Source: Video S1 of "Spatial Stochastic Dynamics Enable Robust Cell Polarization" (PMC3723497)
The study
The authors combine live imaging of budding yeast (Saccharomyces cerevisiae) treated with the mating pheromone alpha-factor with computer models of the polarisome, a protein complex at the tip of the mating projection. Spa2 is an abundant scaffold protein of this complex.

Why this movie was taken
It is a photobleaching (FRAP) experiment used to estimate rate constants for the model. Living cells carrying Spa2-GFP were treated with 20 nM alpha-factor for 2 hours, bleached on a confocal microscope, and then imaged at about 1 frame per second. One second of video equals one second of real time; many frames are repeats. The signal is Spa2-GFP according to the caption, although it is displayed in red here. Single panel, 256 by 256 pixels. No clock or scale bar is seen in the first and last frames, and neither the scale nor the bleached area and moment of bleaching are stated.

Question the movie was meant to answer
How does Spa2-GFP fluorescence behave over time in a photobleaching experiment, and on what timescale?

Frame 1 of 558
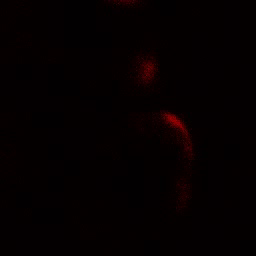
These yeast cells have spent two hours in alpha-factor and are holding a polarity site, where Spa2 gathers beneath the plasma membrane. From other work, pheromone binding to the receptor Ste2 frees Gβγ, which recruits the Cdc24 module and activates Cdc42 locally. Spa2 then scaffolds the polarisome, bringing in the formin Bni1, whose actin cables guide secretory vesicles to the growing projection. Such a cap is maintained by exchange: Spa2 molecules bind, leave into the cytoplasm and are replaced.

In the most strongly labelled cell, Spa2-GFP forms a thin cortical crescent, densest at one end and thinning along the curved cell edge, with only a trace of signal in the adjoining cytoplasm. Most detectable Spa2 is therefore membrane-associated, and the uneven crescent suggests a graded polarisome rather than a compact point, though the cell outline and projection shape cannot be seen. A second, more diffuse patch and a third, cut off by the field edge, probably belong to other cells and could serve as references.

Bleaching destroys fluorophores without removing Spa2, so any return of signal would report exchange with unbleached molecules from the cytoplasm or neighbouring cortex. The bright cap looks unbleached, but one frame cannot establish that.

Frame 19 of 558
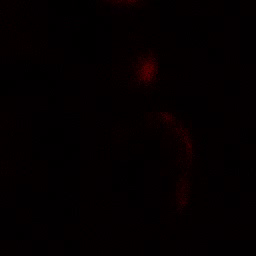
The polarisome has just been bleached: the densest part of the Spa2 crescent has lost about 85% of its fluorescence, the nearer flank about a third, and the far flank only about a tenth, while the patch in the neighbouring cell keeps its signal. Loss graded outward from the cap fits a laser spot with soft edges, perhaps helped by some mixing before this image, better than dispersal of the polarisome or a focus shift, either of which should have affected the whole crescent or added signal elsewhere. The Spa2 scaffold is therefore probably still in place, now carrying dark GFP, and frame 1 can serve as the pre-bleach state.

A weak remnant persists at the upper end of the crescent, separated from the lower cortex by a dim gap where Spa2 had been most concentrated. The remnant could be Spa2 that escaped the laser or the first unbleached molecules binding; one post-bleach frame cannot separate these. The gap shows that neither lateral movement from the flanks nor cytoplasmic binding has yet refilled the site. The neighbour's steady signal makes it a useful reference for imaging-induced fading.

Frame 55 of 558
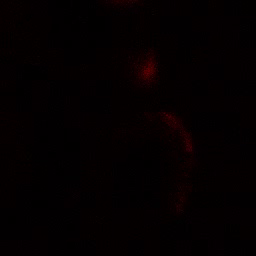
The bleached polarisome is beginning to regain fluorescent Spa2: the dim gap fills in first, joining the upper remnant to the lower cortex, and the upper arc then brightens slightly. The signal returns along the original curve, so the docking sites probably survived the bleach and are exchanging dark Spa2-GFP for fluorescent molecules. The neighbour's patch does not brighten in parallel, which argues against a general rise in signal.

Recovery is still small, roughly a tenth of what the cap lost. Cytoplasmic Spa2 binding is a likely source. Integral proteins diffuse very slowly in the yeast plasma membrane, but peripheral proteins can detach and travel through the cytoplasm (PMC7291136), and Spa2 is probably of this second kind. Over the same 2 seconds the far flank, which the laser barely touched, loses about a third of its signal. The neighbour does not fade, so bright Spa2 is probably leaving the flank to mix through the cell, although a small tilt could also dim it. No refilling front advances clearly from either flank, but these few noisy frames cannot exclude lateral movement.

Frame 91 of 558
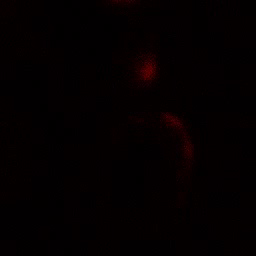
Spa2 exchange continues at the bleached polarisome, but the gain since the gap closed is modest. The arc first becomes smoother and more continuous, and its upper part, where the cap was densest, is now slightly broader and stronger. Spa2-GFP is still far below its pre-bleach level there. The neighbour's patch also looks a little stronger in this frame, so only part of the increase may be real binding.

The far lower cortex has faded and stayed faint, while the neighbour has not dimmed. This makes imaging-induced fading a weaker explanation and fits bright Spa2 leaving the flank as dark molecules from the cap replace it through a shared cytoplasmic pool. A small focus change, or compression erasing weak signal, remains possible. If exchange is the cause, the cell is rebuilding the same gradient from a limited fluorescent supply, so the cap need not regain its original brightness even if every Spa2 molecule is mobile.

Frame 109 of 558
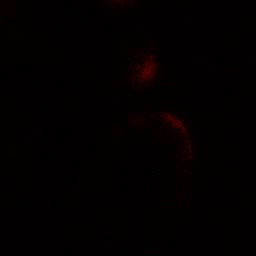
The bleached polarisome keeps regaining fluorescent Spa2, and its gradient is re-forming. The upper arc is now a longer, more even band that reaches down into the former gap, while the flank below it has become fainter. The neighbour's patch is no brighter, perhaps slightly weaker, so this gain is better evidence of real binding than the previous one.

Lateral spreading alone would lengthen the band while lowering its peak, but the upper arc stays at least as bright. Net binding from the cytoplasm, favoured where docking sites are densest, therefore fits better. The opposite trends of cap and flank suit one exchanging pool: fluorescent Spa2 released from the flank can rebind at the cap, while dark Spa2 takes its place. A slight tilt or focus shift could also dim the flank, and the change is only a little above the noise. The cap remains well below its pre-bleach level, so exchange is incomplete.

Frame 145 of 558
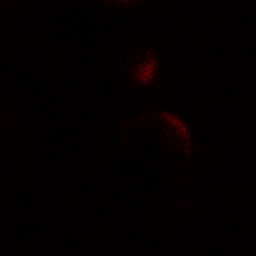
The bleached polarisome has taken up more fluorescent Spa2, and its cap is again a continuous crescent. Most of the gain comes early in the interval, when the arc becomes denser and its stronger part reaches further down through the former gap. The neighbour's patch hardly changes at that step, so net binding fits better than a general rise in signal. Later the cap mainly holds its level while the neighbour brightens and changes shape, so that step says little about exchange and shows the neighbour is an imperfect reference.

The far flank stays faint, consistent with a shared pool being redistributed toward the densest docking sites, though some lateral movement remains possible. New images seem to arrive about every 18 frames; at the stated one per second, partial recovery has taken roughly 7 seconds. Spa2 therefore probably turns over within seconds to tens of seconds, but the cap remains below its pre-bleach brightness and no plateau is established.

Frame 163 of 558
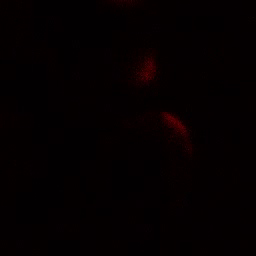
The polarisome cap gains more fluorescent Spa2, so the pause suggested in the last note was not a plateau. The upper arc, where the cap was densest before the bleach, is brighter and thicker than one image earlier, and the peak of the gradient now sits nearer that end again. The neighbour's patch dims slightly over the same step, so a general rise in signal cannot explain the gain, although a small tilt or focus shift could affect the two cells in opposite ways.

The lower flank stays faint, with no bright front moving up from it. This again favours Spa2 binding from the cytoplasm, probably at docking sites that remained concentrated at the old peak, over lateral spreading alone. The thickening toward the cell interior may be blur from cap lying slightly out of focus rather than Spa2 arriving in the cytoplasm. About 8 seconds after the bleach, recovery is still incomplete.

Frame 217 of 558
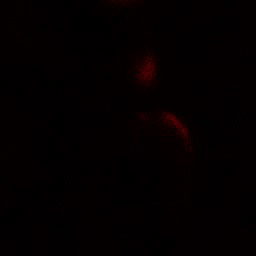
The polarisome cap reaches the top of its first recovery and then starts to thin out. In the first two new images the upper arc holds fluorescent Spa2 equal to about half of what the bleach removed. In the last image its densest part dims by about a tenth while the neighbour's patch does not dim. Total signal along the cortex of the bleached cell stays the same, so Spa2-GFP is probably spreading out rather than being lost.

A faint spot appears on the cortex beyond the cap's upper end as the peak drops, which could be the first Spa2 to settle there, or noise in a single image. Release from the cap followed by rebinding elsewhere would fit, as would a small tilt. The cap also looks thinner than before, which supports reading its earlier inward thickening as blur rather than Spa2 building up in the cytoplasm. About 11 seconds after the bleach, exchange may be near balance for the cell as a whole, but the cap itself is not at a steady level.

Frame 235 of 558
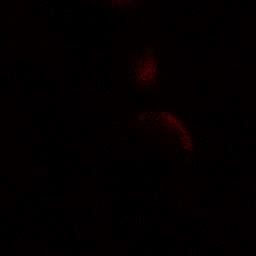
Spa2 in the bleached cell is spreading along the cortex: the cap's peak dims again, now about a quarter below its level at 9 seconds, while both of its ends gain signal. A faint arc joins the upper end of the cap to the spot noted last time, and the lower flank brightens at its far end. Total cortical signal barely changes and the neighbour's patch is no brighter, so this is mainly redistribution rather than fading or new recovery.

The spot's return in a second image makes it less likely to be noise; it probably marks sparse Spa2 beyond the main polarisome. Molecules released from the peak and rebinding from the cytoplasm could label both ends at once, whereas sliding along the membrane would have to cover this distance in about a second. The polarisome may be loosening from a focused cap into a broader zone. A slight tilt could also expose more cortex, although the cell's edge has not visibly moved. About 12 seconds after the bleach, the cap is not holding a plateau.

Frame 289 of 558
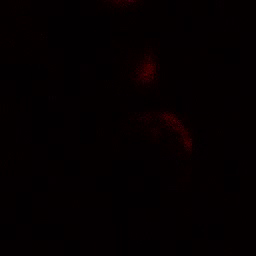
The polarisome stays spread out: Spa2 forms a long, shallow crescent whose old peak is now little brighter than the lower flank. The cap holds this weaker level through the middle of the interval and dims further in the last image. The neighbour's patch also weakens in that image, so the final step is at least partly a general drop in signal or focus. The earlier loss of density is different, because the neighbour stayed comparatively steady while the cap fell well below its level at 9 seconds.

The more even spread has now lasted several images, so it is probably a real broadening of the polarisome rather than flicker. Bleaching alone does not explain it, because dark molecules at the densest sites should be replaced with time and the peak should grow. The spot beyond the upper end blurs into a faint, diffuse band, so it was probably not a stable Spa2 cluster. A weak haze inside the cell could be cytoplasmic Spa2, but it is near noise level. About 15 seconds after the bleach, the cap holds less fluorescent Spa2 than it did at 8 to 10 seconds.

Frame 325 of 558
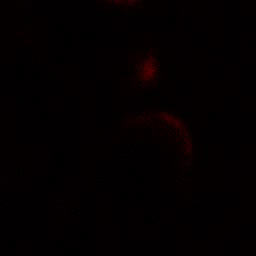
The polarisome is now at its most diffuse so far: Spa2 is thinly spread along a continuous crescent, and its densest part, still in the upper arc, dims again to little more than half its level at 9 seconds. The faint band beyond the cap's upper end strengthens through both new images into a smooth curve continuous with the cap, and the lower flank trails faintly further along the cortex. Total cortical signal does not fall, so Spa2-GFP is spread more widely rather than lost.

The neighbour's patch becomes slightly brighter and more compact at the same time, so general fading cannot explain the weaker cap, although opposite focus changes in the two cells remain possible. The simplest reading is that the polarisome has temporarily lost focus, with Spa2 molecules binding over a wider stretch of cortex. Blurred, out-of-focus cap could still contribute to the faint band. The weak haze inside the cell changes shape between images and cannot be read as a growing cytoplasmic pool. About 17 seconds after the bleach, the cap is far below both its starting brightness and its own first maximum.

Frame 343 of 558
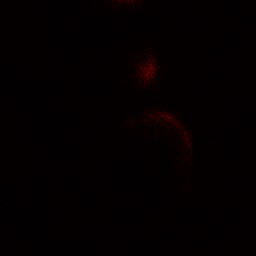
The densest Spa2 in the bleached cell has begun to shift toward the crescent's upper end. The cortex just above the old peak gains signal by nearly half, while the old peak and the flank below it weaken further. Total cortical signal does not rise and the neighbour's patch is no brighter overall, so this looks like Spa2 being redistributed from one stretch of cortex to the next rather than more recovery.

A polarity site moving along the membrane would produce this, with Cdc42 and its partners drawing Spa2 to a new position. Mobile polarity sites, followed by their Spa2 signal, are known in mating yeast (PMC9027094). One image cannot separate that from flicker or a slight tilt, though the cell's edge stays in place. The haze inside the cell weakens again, so it was probably mostly noise or out-of-focus light. About 18 seconds after the bleach, the stretch of cortex that was bleached most holds little more fluorescent Spa2 than it did 3 to 4 seconds after the bleach.

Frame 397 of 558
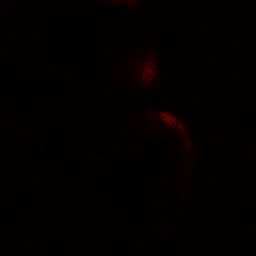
The polarisome refocuses: Spa2, spread thinly a few seconds ago, gathers into a compact, bright segment slightly nearer the upper end than the pre-bleach peak. Its densest point first lies close to the upper end, then settles nearer the old peak as it nearly doubles in brightness. The faint band beyond the upper end fades and the flank stays weak. The neighbour's patch hardly changes, so a general rise in signal is not the cause.

The crescent becomes narrower while total cortical signal rises by only about a fifth. Part of the new peak is therefore Spa2 drawn in from neighbouring cortex, and part is probably further binding from the cytoplasm. In other work, positive feedback among Spa2, Bni1 and actin cables is proposed to focus the polarisome (PMC8824340), and such feedback could rebuild a cap after it has loosened. The upper edge of the segment is already as bright as before the bleach. Much of the jump comes in the last image, where a focus change could sharpen the cap, and compression gives the segment an artificially abrupt edge. This is about 21 seconds after the bleach.

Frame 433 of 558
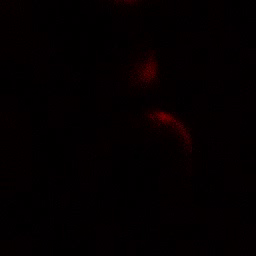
The polarisome is now concentrated nearer the crescent's upper end than before the bleach. The upper arc stays bright through two more images, and Spa2-GFP then rises strongly on its upper side, where the cortex becomes more than twice as bright as in the pre-bleach image. Refilling of the old pattern cannot do this; the dense zone itself has probably moved by about half the width of the original cap. The cell's edge and the neighbour's position stay put, so stage drift is not the cause.

The nearer flank also brightens in the last image and total cortical signal reaches its highest since the bleach. The neighbour's patch is stronger in that image too, by about an eighth, so part of this rise is not exchange. The shift toward the upper end has lasted several images, which makes flicker unlikely, although a tilt of the projection remains possible. Wandering of the polarity patch by vesicle delivery along actin cables is known from other work (PMC3718343). About 23 seconds after the bleach, recovery by exchange and movement of the polarisome can no longer be read separately.

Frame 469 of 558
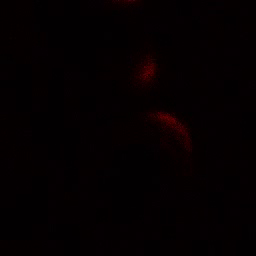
The polarisome moves part of the way back toward its pre-bleach position. The densest Spa2 first shifts from the upper end toward the flank, still bright and compact, and then dims and spreads into a smoother band running from the upper arc into the near flank. The cortex beyond the upper end, strongly labelled a moment ago, weakens across both images.

The peak loses about a fifth of its brightness over the interval, but the neighbour's patch fades by nearly as much, so most of that loss is probably a general drop in signal or focus rather than Spa2 leaving the cap. The change in position is not explained this way. The dense zone spent several seconds near the upper end before turning back, which fits a polarity site roaming within a limited stretch of cortex better than single-image flicker, though a rocking tilt could imitate it. The faint haze inside the cell is weak evidence for cytoplasmic Spa2. About 25 seconds after the bleach, the cap remains below its starting brightness.

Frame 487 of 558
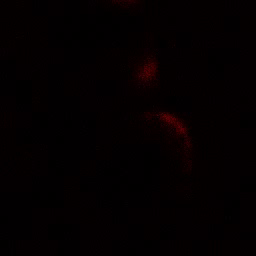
The polarisome continues to withdraw from the crescent's upper end: the cortex there loses about a third of its Spa2-GFP, while the signal lower down forms a thinner, better-defined band from the old peak into the near flank. A segment of the near flank brightens until it almost matches the upper arc, without a clear overall gain. The neighbour's patch is slightly dimmer and more diffuse, so a general rise in signal does not explain the brighter flank.

Loss at one end with gain at the other fits the dense zone sliding back toward its pre-bleach place, by release at the upper end and rebinding nearer the flank. The change comes with a single new image, however, and a small tilt or focus shift could sharpen this cap while blurring the neighbour; the abrupt edge of the bright flank segment is partly compression.

The haze inside the cell weakens as the band sharpens, so much of it was probably out-of-focus cap rather than cytoplasmic Spa2. About 26 seconds after the bleach, the cap is still dimmer than at the start.

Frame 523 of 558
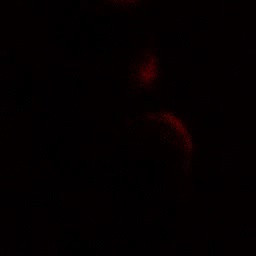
The polarisome first gathers tightly at its pre-bleach position and then loosens toward the flank. In the first new image the densest Spa2 lies almost exactly where it was before the bleach and is clearly brighter than just before. In the next it falls by about a quarter and the band evens out, with its densest part slightly further down and the near flank brighter. Total cortical signal barely changes at that second step, so Spa2 is mainly being redistributed along the membrane rather than gained or lost.

The neighbour's patch keeps nearly the same total signal but becomes more diffuse as the cap softens, so a small shared focus change could explain part of the drop. Haze inside the cell reappears with it, again suggesting out-of-focus light more than cytoplasmic Spa2.

The dense zone has now swung toward the upper end, back, and slightly past its starting point without leaving the same stretch of cortex. This suggests that the polarity site is held within the projection while its focus moves. About 28 seconds after the bleach, it remains dimmer than at the start.

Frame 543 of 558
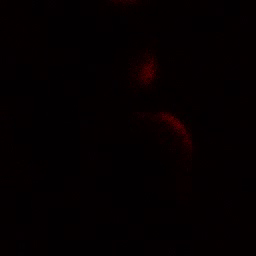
The polarisome shows no net gain of fluorescent Spa2 in the one new image. The cap stays in a smooth band with its densest part at or just below the pre-bleach peak, and the near flank weakens slightly. The neighbour's patch is a little dimmer and the faint cortex beyond the upper end hardly changes, so neither supports a new wave of binding. The haze inside the cell also gives no sign of a growing cytoplasmic pool.

About 29 seconds after the bleach, the cap has regained its position and graded shape, but only a little under half of the fluorescence it lost. It reached about half by 9 seconds, thinned out as Spa2 spread along the cortex, and then refocused nearer the upper end around 21 to 23 seconds. The first rise therefore reports exchange within seconds, while the later swings probably report the polarisome moving and changing focus. The shortfall could reflect fluorophores lost from a limited pool, dark molecules still bound, or a slowly exchanging fraction. A rate constant would need to follow the moving cap, and averaging over several cells.

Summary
Yeast cells held in alpha-factor keep Spa2 in a polarisome beneath the membrane. From other work, pheromone signalling through Cdc42 sustains this site, and Spa2 scaffolds the formin Bni1, whose actin cables guide secretion. At the start, Spa2-GFP forms a graded cortical crescent. By frame 19 the bleach has removed about 85% of the signal at its densest point and about a third from the near flank, sparing most of the far flank and a neighbouring cell's patch.

Fluorescent Spa2 then returns along the same curve, reaching about half of the loss by 8 to 10 s. The cap does not stay there. From about 11 to 19 s its peak thins while the crescent broadens and total cortical signal changes little. Spa2 then refocuses into a bright cap nearer the upper end at 21 to 23 s, and drifts back to the old position by 27 to 29 s, dimmer than at the start. Exchange with cytoplasmic Spa2 at surviving docking sites is the likeliest explanation of the first rise; lateral movement is not excluded. The later changes are probably movement and refocusing of the polarisome.

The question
The movie answers this partly. Spa2-GFP is lost locally between frames 1 and 19 and recovers incompletely within seconds. Frames 55 to 181 show the main return, with half of that first gain reached about 5 s after the bleach image (just after frame 109). Frames 325 to 361 show the dip, when the cap holds only about a fifth of what it lost. Frame 433 shows the refocused cap, at about two-thirds, and frame 543 ends a little under half. Because the first rise is nearly straight and is followed by a dip, a single exponential, a mobile fraction and a rate constant are not well determined from this one cell. In the authors' simulated version, the cap refills at one fixed place, half back at about 3 to 4 s and mostly back by 15 s. One pre-bleach image, compression, possible focus changes and an imperfect reference cell limit the reading.

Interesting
The far flank, almost unbleached, loses half its signal within about 3 s and never regains it, while the cap gains. Its loss equals roughly half of the cap's gain in the first 9 s, as expected if bright Spa2 leaves there and dark molecules replace it through a shared pool. Confidence is moderate, since tilt or compression could also dim weak signal. Repeated bleaching of the cap while measuring flank and cytoplasm, with an unbleached membrane marker for focus, would test this.

The polarisome appears to lose focus, move toward the crescent's upper end and return within about 15 s. Around frame 433 the cortex there is more than twice as bright as before the bleach, which refilling of the old pattern cannot produce, and the cell's edge stays still. In a companion movie of unbleached Spa2-GFP cells, the dense zone also shifts along the projection front, and wandering polarity sites are known in mating yeast (PMC3718343). Confidence is moderate, because tilt is not excluded. Fast three-dimensional imaging of Spa2 with a Cdc42 activity reporter, without bleaching, would decide; loss of *BNI1* could test the role of actin cables.

Weak Spa2 signal beyond the cap's upper end is strongest around frame 325, just before the dense zone moves that way. It could be sparse Spa2 marking the cortex the site is about to occupy; confidence is low, because out-of-focus cap looks similar. TIRF or single-molecule tracking could measure how long Spa2 stays there.

